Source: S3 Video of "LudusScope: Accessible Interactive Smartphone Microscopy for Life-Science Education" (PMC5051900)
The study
The authors build a 3D-printed smartphone microscope in which four LEDs around the sample, driven by a joystick, shine directional light on live microorganisms, and write phone apps for games and measurements.

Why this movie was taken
It demonstrates a single-player game with live Euglena gracilis (no genetic change or fluorescent marker) in a thin microfluidic chamber. It is a phone-screen recording that includes app menu and score screens. Game graphics lie over the live image: a red circle marks the region where software tracks one cell; a virtual ball is placed according to that cell's computed swimming direction, with a dotted line projecting the path; there is also a virtual goal, which switches sides every 30 s. A "Shoot Ball" button sends the ball along the line; tapping the screen selects a cell. A scale bar, speed readout and enlarged view of the tracked cell are displayed. Cells are about 50–80 µm long. Playback is real-time; total duration is not stated. Whether the screen shows which LED is on is unsure.

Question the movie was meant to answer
How do the tracked cell and its neighbours swim while a player applies directional light, and how do the tracking and virtual ball behave during play?

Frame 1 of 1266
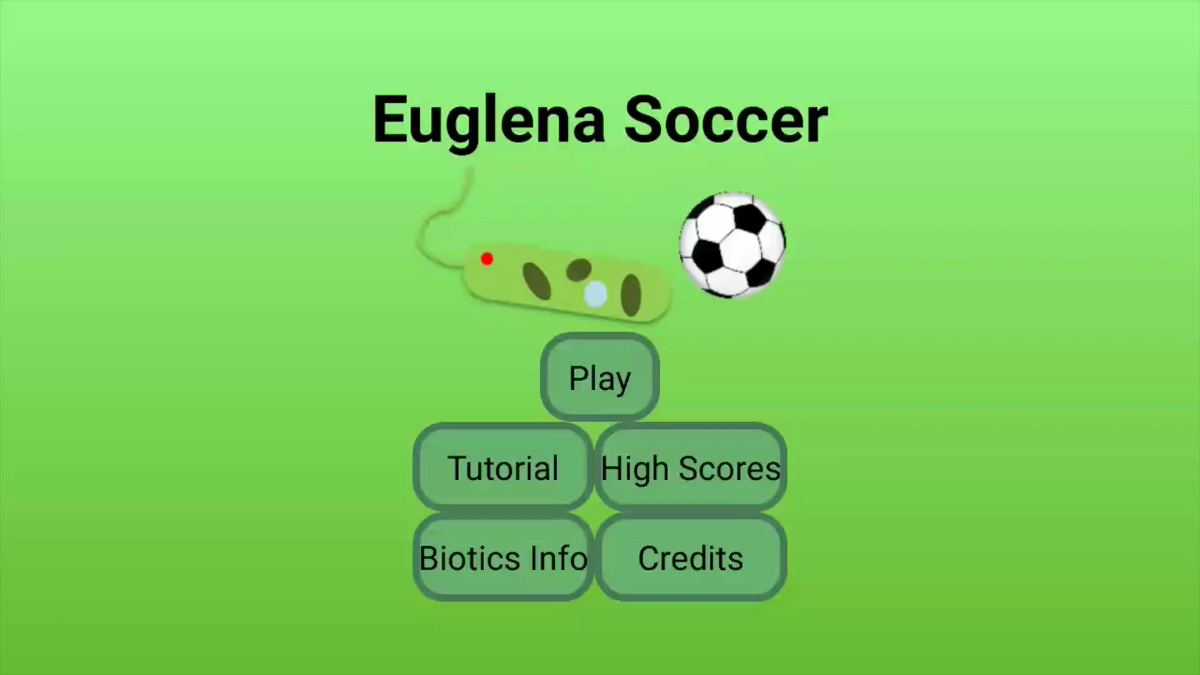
*Euglena gracilis* is a single-celled, photosynthetic flagellate that pulls itself along with one emergent flagellum at its front end, rolling about its long axis as it swims. Other work shows how it senses light direction: a photoreceptor at the flagellar base, containing the blue-light-activated adenylyl cyclase PAC, is periodically shaded by the carotenoid-rich eyespot as the cell rolls. Light probably raises cAMP, which alters the flagellar beat and turns the cell a little on each rotation. Repeated turns steer it toward moderate light or away from strong light, so it can photosynthesise without photodamage. Beneath the plasma membrane, a pellicle of sliding protein strips lets the body bend and round up.

The experiment will probe this steering loop: a player switches the light direction, and the tracked cell and its neighbours may reorient over seconds. Because every cell in the chamber shares the stimulus, neighbours help separate a light response from spontaneous turning.

No living cell is visible yet, so swimming and light response cannot be judged. The app's menu shows only a drawn *Euglena*, with an anterior flagellum, a spot beside its base representing the eyespot, and dark bodies that probably stand for chloroplasts.

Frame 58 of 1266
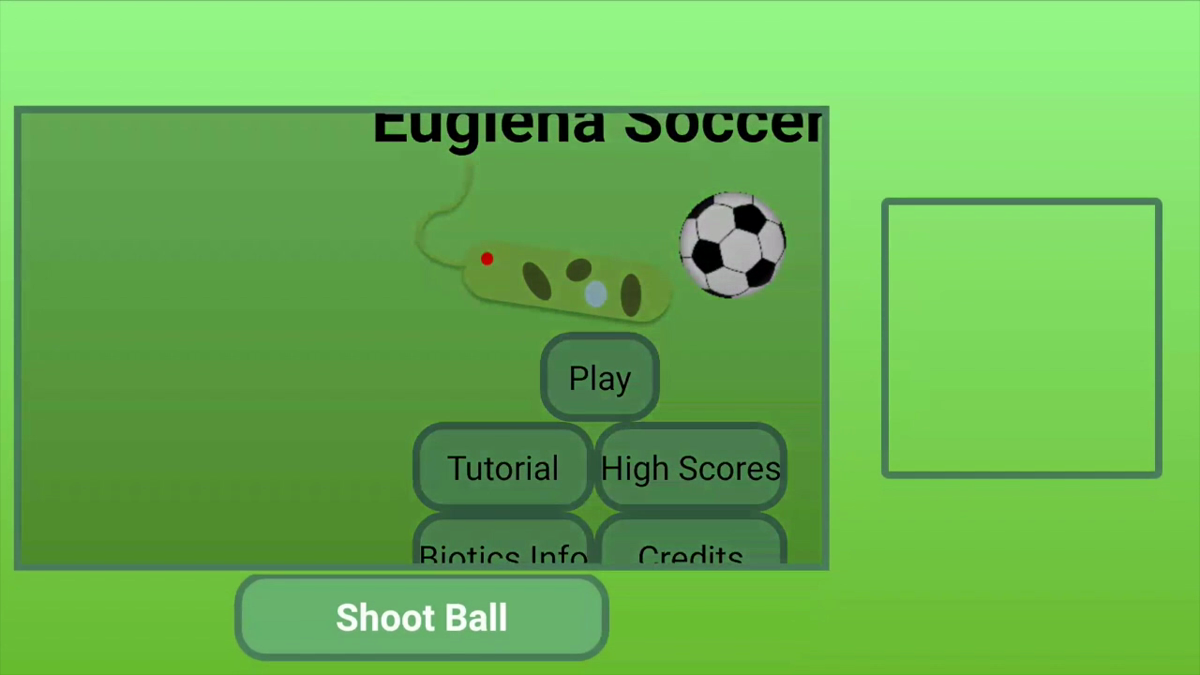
The living *Euglena* are still out of sight, so this interval says nothing about their swimming, orientation or light response. The player has pressed Play and the game layout is opening, but its main field still shows the menu drawing and the enlarged-cell panel is empty. The darkening over that field belongs to the screen change and is not evidence that the light on the cells has changed.

The cells in the chamber are probably swimming already, under whatever light is on. Their recent light exposure is therefore unknown, and in other work *Euglena* adapts its light responses to prior exposure. The first live frames will give starting positions and headings, but a naive, unstimulated baseline cannot be assumed.

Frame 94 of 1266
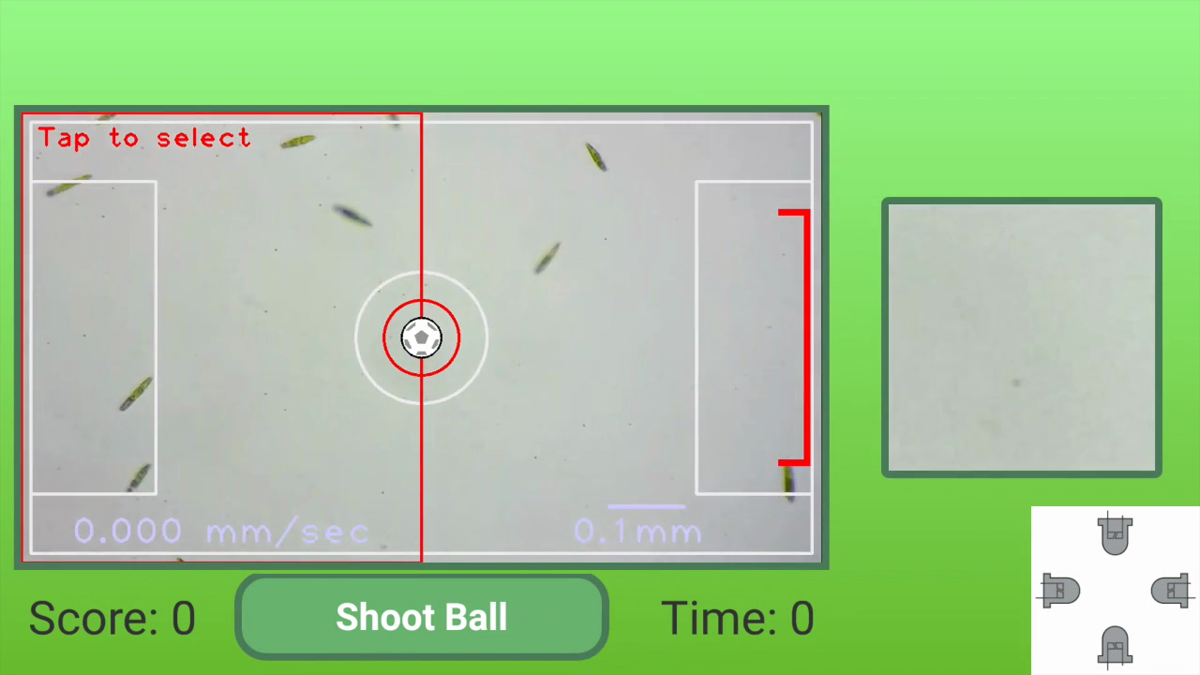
The *Euglena* are already swimming when the live view opens, each on its own course. They are green, spindle-shaped cells about 50–60 µm long; the green comes from chloroplast chlorophyll. Against the scale bar, the fastest cells cover roughly one and a half body lengths, while a slower one covers about half. That spread probably reflects differences in flagellar beat or swimming depth.

Headings are mixed, but not entirely random. Two neighbours near the unguarded goal area and one on the opposite half swing their long axes toward the same side of the chamber, where two or three others are already heading. A few cells instead head elsewhere. Shared turning could be phototaxis to light applied earlier or to stray light, but spontaneous turns in so few cells could look the same. All four LED icons are grey, perhaps meaning none is lit.

The fading glare is probably camera exposure settling. No cell is selected, so zero speed describes an empty tracking region.

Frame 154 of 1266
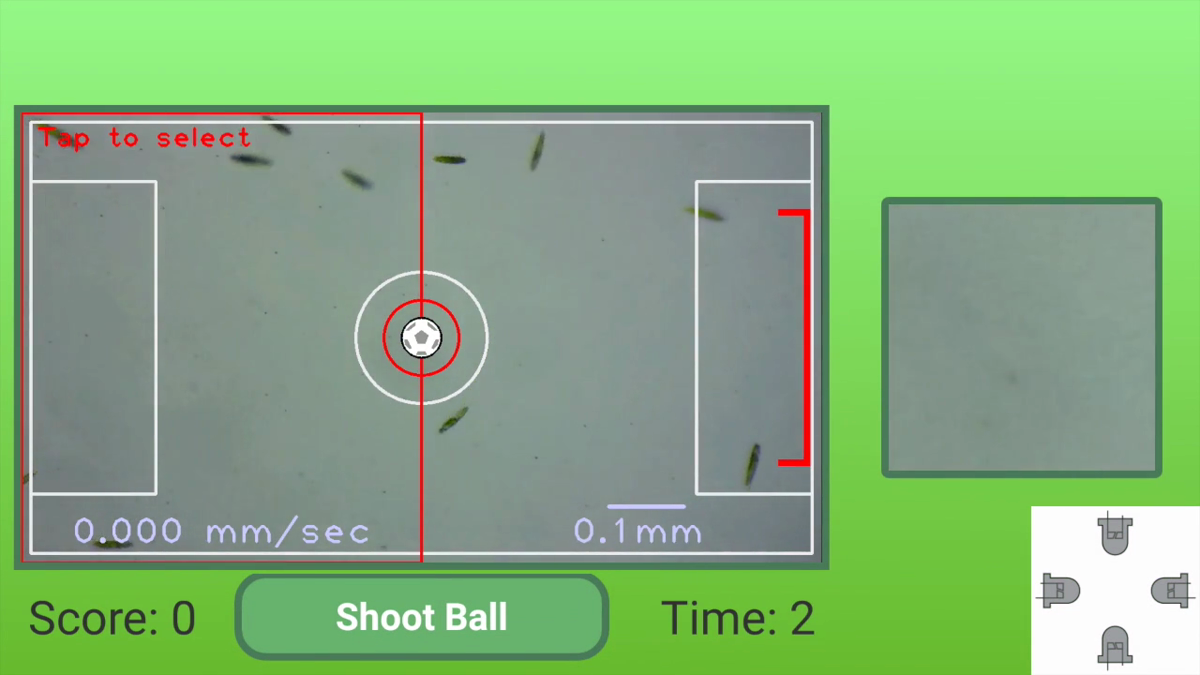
The *Euglena* are cruising independently, with no common direction. One cell passes beside the centre circle at about 0.12 mm/s, while one near it heads the other way across the half and another swims toward the goal, both at about 0.08 mm/s. With all four LED icons still grey, this looks like unsteered baseline swimming. The shared turning I suggested earlier has not held up.

The cell passing the centre swings its long axis from oblique to steep and back while keeping its course, probably the wobble of helical swimming. Two other cells really turn. One enters from the edge and veers through roughly a right angle within about a second. Its neighbour shortens to a dark stub, then lengthens and moves off blurred, so it probably pitched through the chamber's depth; a brief pellicle contraction is also possible.

The view also dims early on. A true light drop could trigger photophobic turns, but most cells hold course, favouring camera exposure. No cell is selected yet.

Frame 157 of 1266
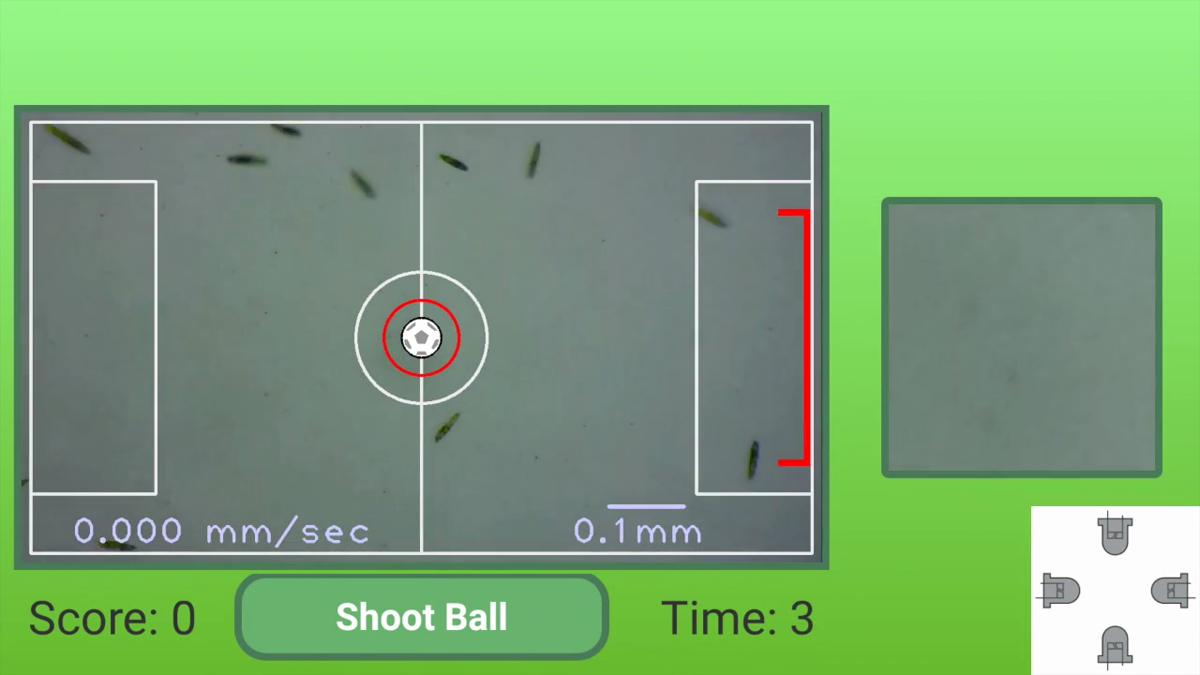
The *Euglena* are still swimming freely along their separate courses, each advancing only about 5–12 µm, at most a quarter of a body length. The cell below the centre circle continues obliquely away from it, a neighbour near the side edge swims into the field, and the cell at the lower end of the goal moves up along the goal line.

Three cells swing their long axes by roughly 15–25° while barely changing position. That is fast for phototactic steering, which other work shows building up over successive body rolls. It could be the wobble of a rolling, helically swimming cell. All three swing the same way, but with so few cells this could be coincidence; a real turn would have to persist.

The whole field drops by about 13% within a tenth of a second, without any cell stopping. Steps this abrupt accompany changes of the lit LED in the same study's tracing movie, so a real change of light is at least as likely as a camera adjustment, although all LED icons are still grey. The interval is too short for a photophobic response to show. The tracking circle still holds no cell.

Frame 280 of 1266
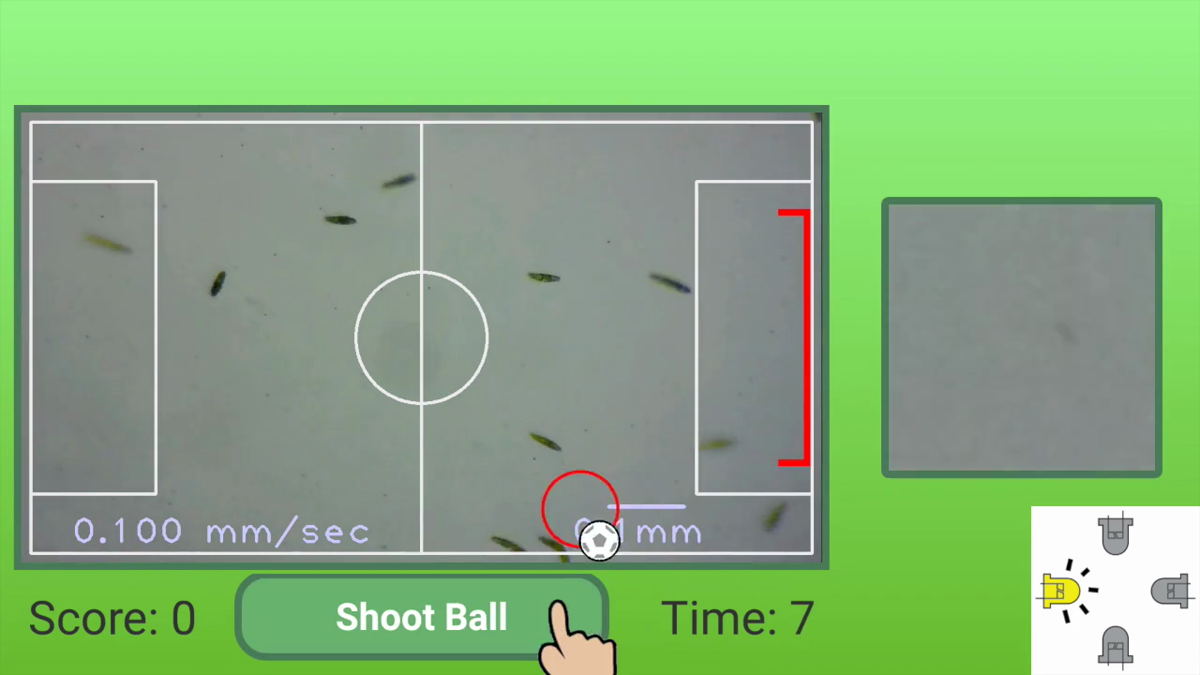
*Euglena* respond to the abrupt darkening by pivoting. In the second after it, large body-axis swings (over 15° in a tenth of a second) become about three times as frequent, rising from roughly 11% to 34% of measurements, and the cell below the centre circle shortens to a dark stub and nearly stalls. In other work such tumbling marks a photophobic response to a light step, PAC-dependent when light increases [PMC8911436]. The LED icon lights only about 1.5 s after the darkening, so the icon probably lags the real switch.

Out of this pivoting comes a shared course. Three of seven cells moved goalward before the darkening; soon after the icon lights nearly all do, away from the LED shown lit on the other side. This fits negative phototaxis. The cell that becomes tracked was heading obliquely away from the goal, kept that course briefly after the icon lit, then curved within about a second to swim obliquely goalward at about 0.12–0.16 mm/s. One descending neighbour turns goalward too, but another nearly stalls with its axis crosswise, so the response is uneven.

The enlarged view shows the tracked cell packed with green chloroplasts. By the end, the tracking circle has overshot it and is empty, so the 0.100 mm/s readout may not be its current speed.

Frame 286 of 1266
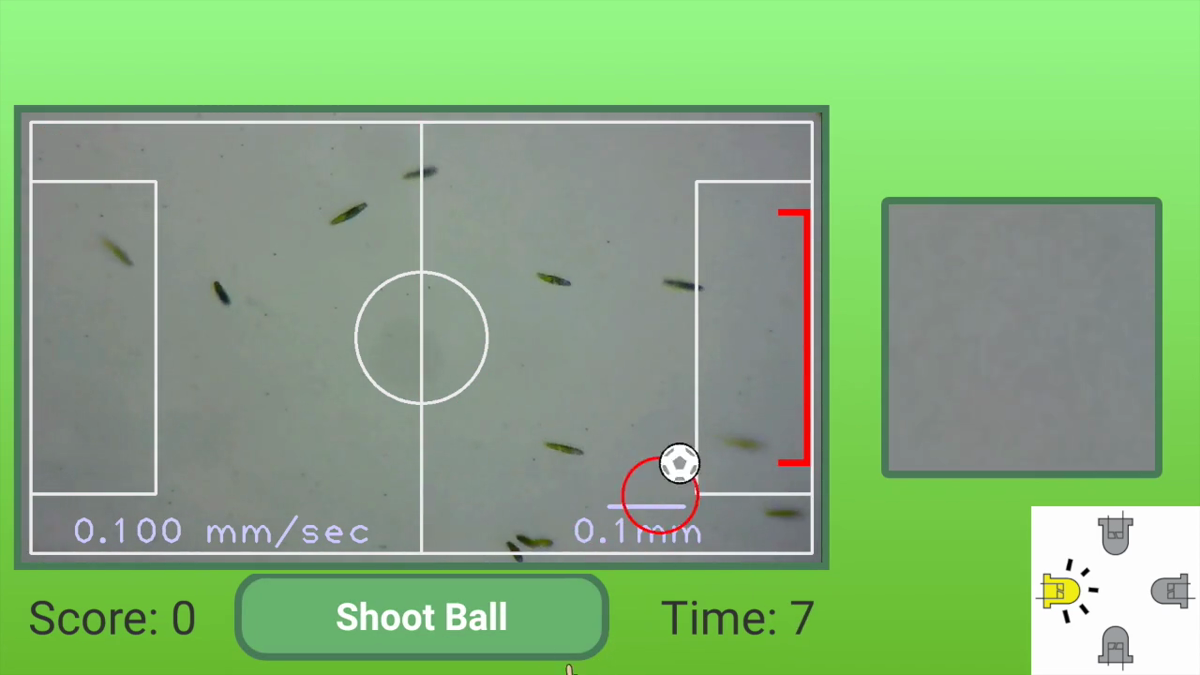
The *Euglena* keep swimming goalward, away from the lit LED, each covering only about 10–35 µm, less than a body length. Movement toward the goal is now shared by most cells, which fits continued negative phototaxis, though several were already going that way before the light.

Turning remains uneven. The cell that had nearly stalled crosswise swings its axis by roughly 45° and creeps goalward. Another, in the corner below the goal, goes from crosswise to lying along the light axis. Both swings are fast, so they may combine phototactic correction with helical wobble. The latter is likelier in the cell just short of the centre line, which tips obliquely while advancing little. If these are real turns, the new headings should persist as the cells roll.

Two cells meet or overlap at the chamber's lower edge, so their individual turns cannot be resolved. The tracking circle and ball travel about 100 µm with no cell inside; that motion and the unchanged 0.100 mm/s readout are not measures of living swimming.

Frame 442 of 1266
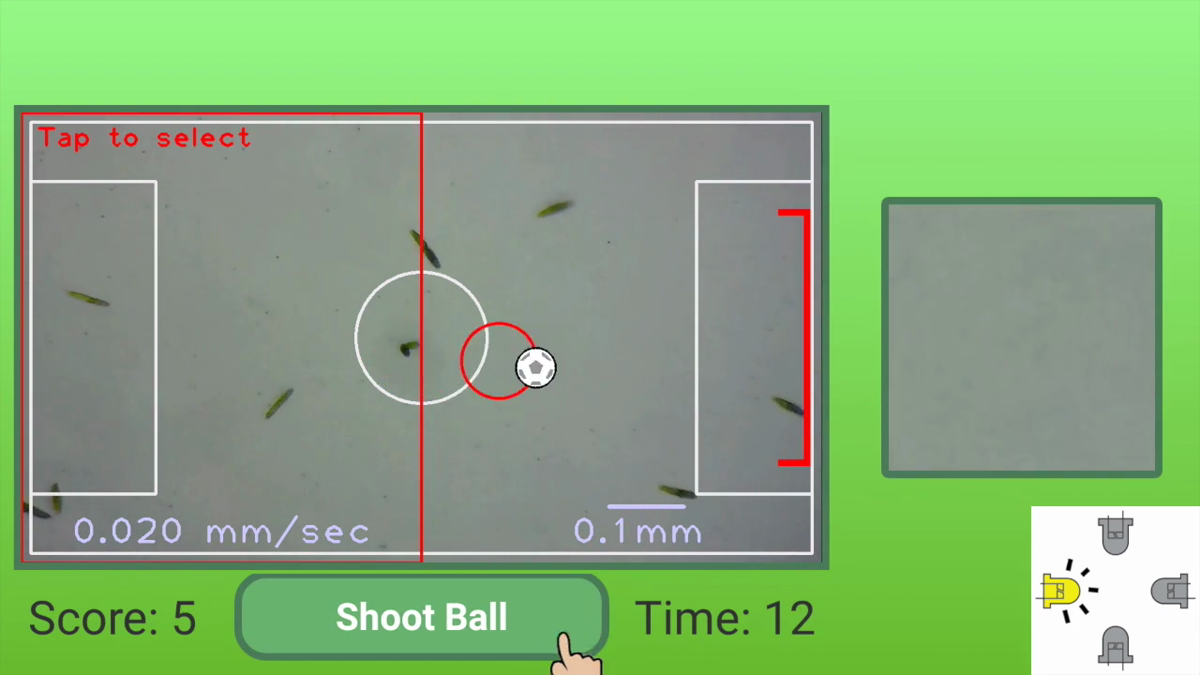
Most *Euglena* keep drifting goalward, away from the lit LED, so the negative phototaxis holds for several seconds. Abrupt pivoting, common just after the darkening, becomes rarer by the end of the interval, as expected if cells recover from a photophobic response and resume steady swimming. Two neighbours crossing the upper half tip one way and then the other while still advancing, so these swings look like helical wobble around a maintained heading.

One cell does not comply. It appears to come from the overlapping pair at the lower edge, swims obliquely toward the LED side at about 0.1 mm/s, then stalls beside the centre circle. The enlarged view shows it kinked near mid-body, turning and changing its bend without getting anywhere (readouts 0.013–0.035 mm/s). Its two arms together make about one body length, favouring a bent cell over a dividing pair. Sliding pellicle strips probably produce the kink, perhaps with a changed flagellar beat; wall contact is another possibility.

The projected shot therefore swings from away from the goal to toward it without matching travel: here it follows body shape more than swimming. By the end, the ball and empty circle have left the cell behind.

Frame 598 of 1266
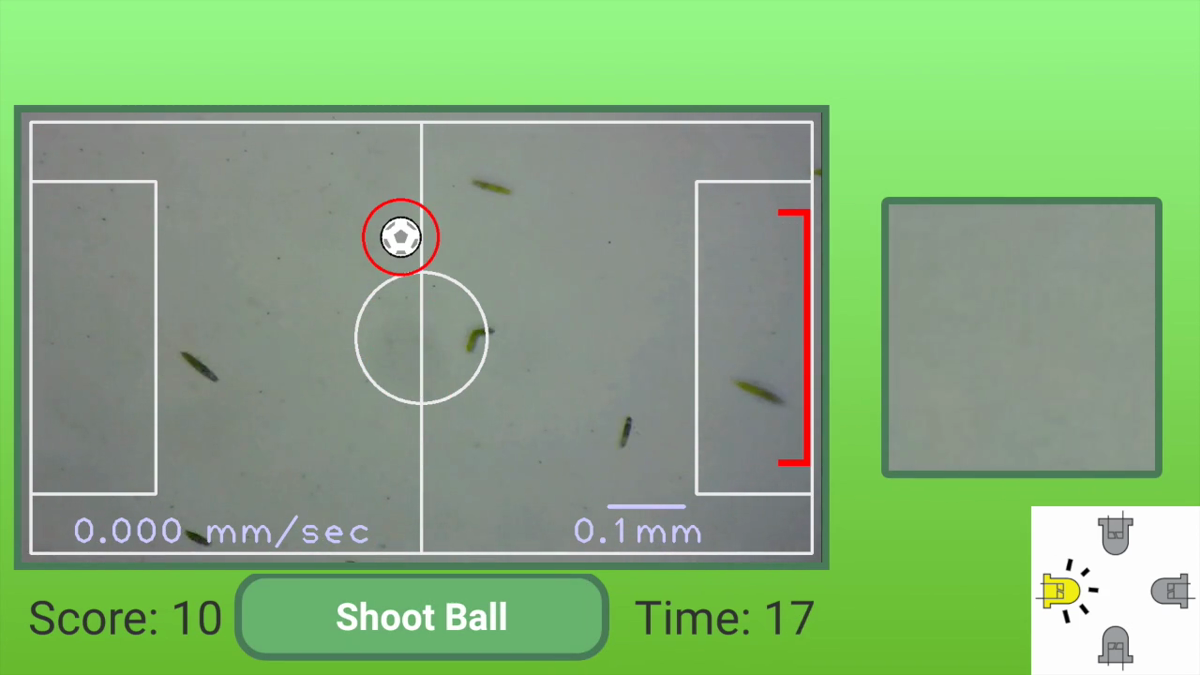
The tracked *Euglena* keeps flexing while the lit LED icon stays unchanged. Its body opens into a wide V, folds sharply, almost straightens and bends again, with little net movement for three to four seconds. Such reversible bending fits euglenoid movement driven by sliding pellicle strips, though the hinge recurs near mid-body, so two joined daughters are not ruled out. Still hooked, it then drifts about 90 µm goalward, so the flagellum is probably pulling again. The 0.000 mm/s readout misses this because the circle has left with the shot ball.

Most neighbours continue away from the light, some at about 0.09 mm/s, and the corner cells move goalward after lingering. However, one cell enters from the goal side and swims toward the LED at about 0.14 mm/s, so negative phototaxis is a majority bias, perhaps reflecting different sensitivity or adaptation. Two other cells cross in an X; one then pauses and swings crosswise, but collision and passing at different depths look alike here.

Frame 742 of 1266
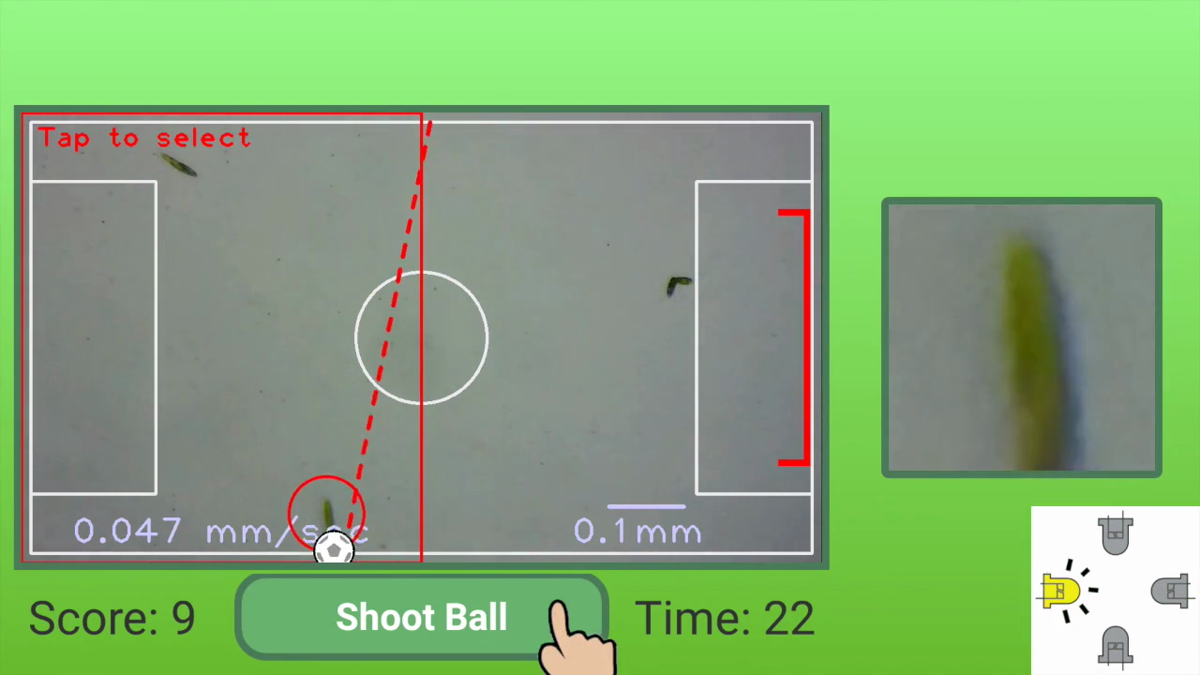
The lit LED icon goes grey for about three seconds and returns near the end, but it is not clear that the light on the *Euglena* was interrupted. The field shows no brightness step comparable with the abrupt darkening seen before the first LED icon lit, so the cells may have been under steady light.

The newly tracked cell was drifting obliquely goalward at roughly 0.06 mm/s. It holds course for about two seconds after the icon begins to fade, then nearly stalls for about a second while its long axis pivots back and forth through roughly a right angle, and finally swims crosswise to the light axis, again at about 0.06 mm/s. Such pivoting resembles a photophobic turn, but with no confirmed light step a spontaneous turn or pitching through depth fits as well.

No neighbour clearly reacts in the same way. The fast swimmer heading toward the LED leaves at a steady 0.13 mm/s. The kinked cell travels about 250 µm goalward while opening, shortening to a stub and hooking again, supporting renewed flagellar propulsion alongside pellicle bending.

A new cell enters from the LED side swimming goalward. The ball line swings far more than the tracked cell's path.

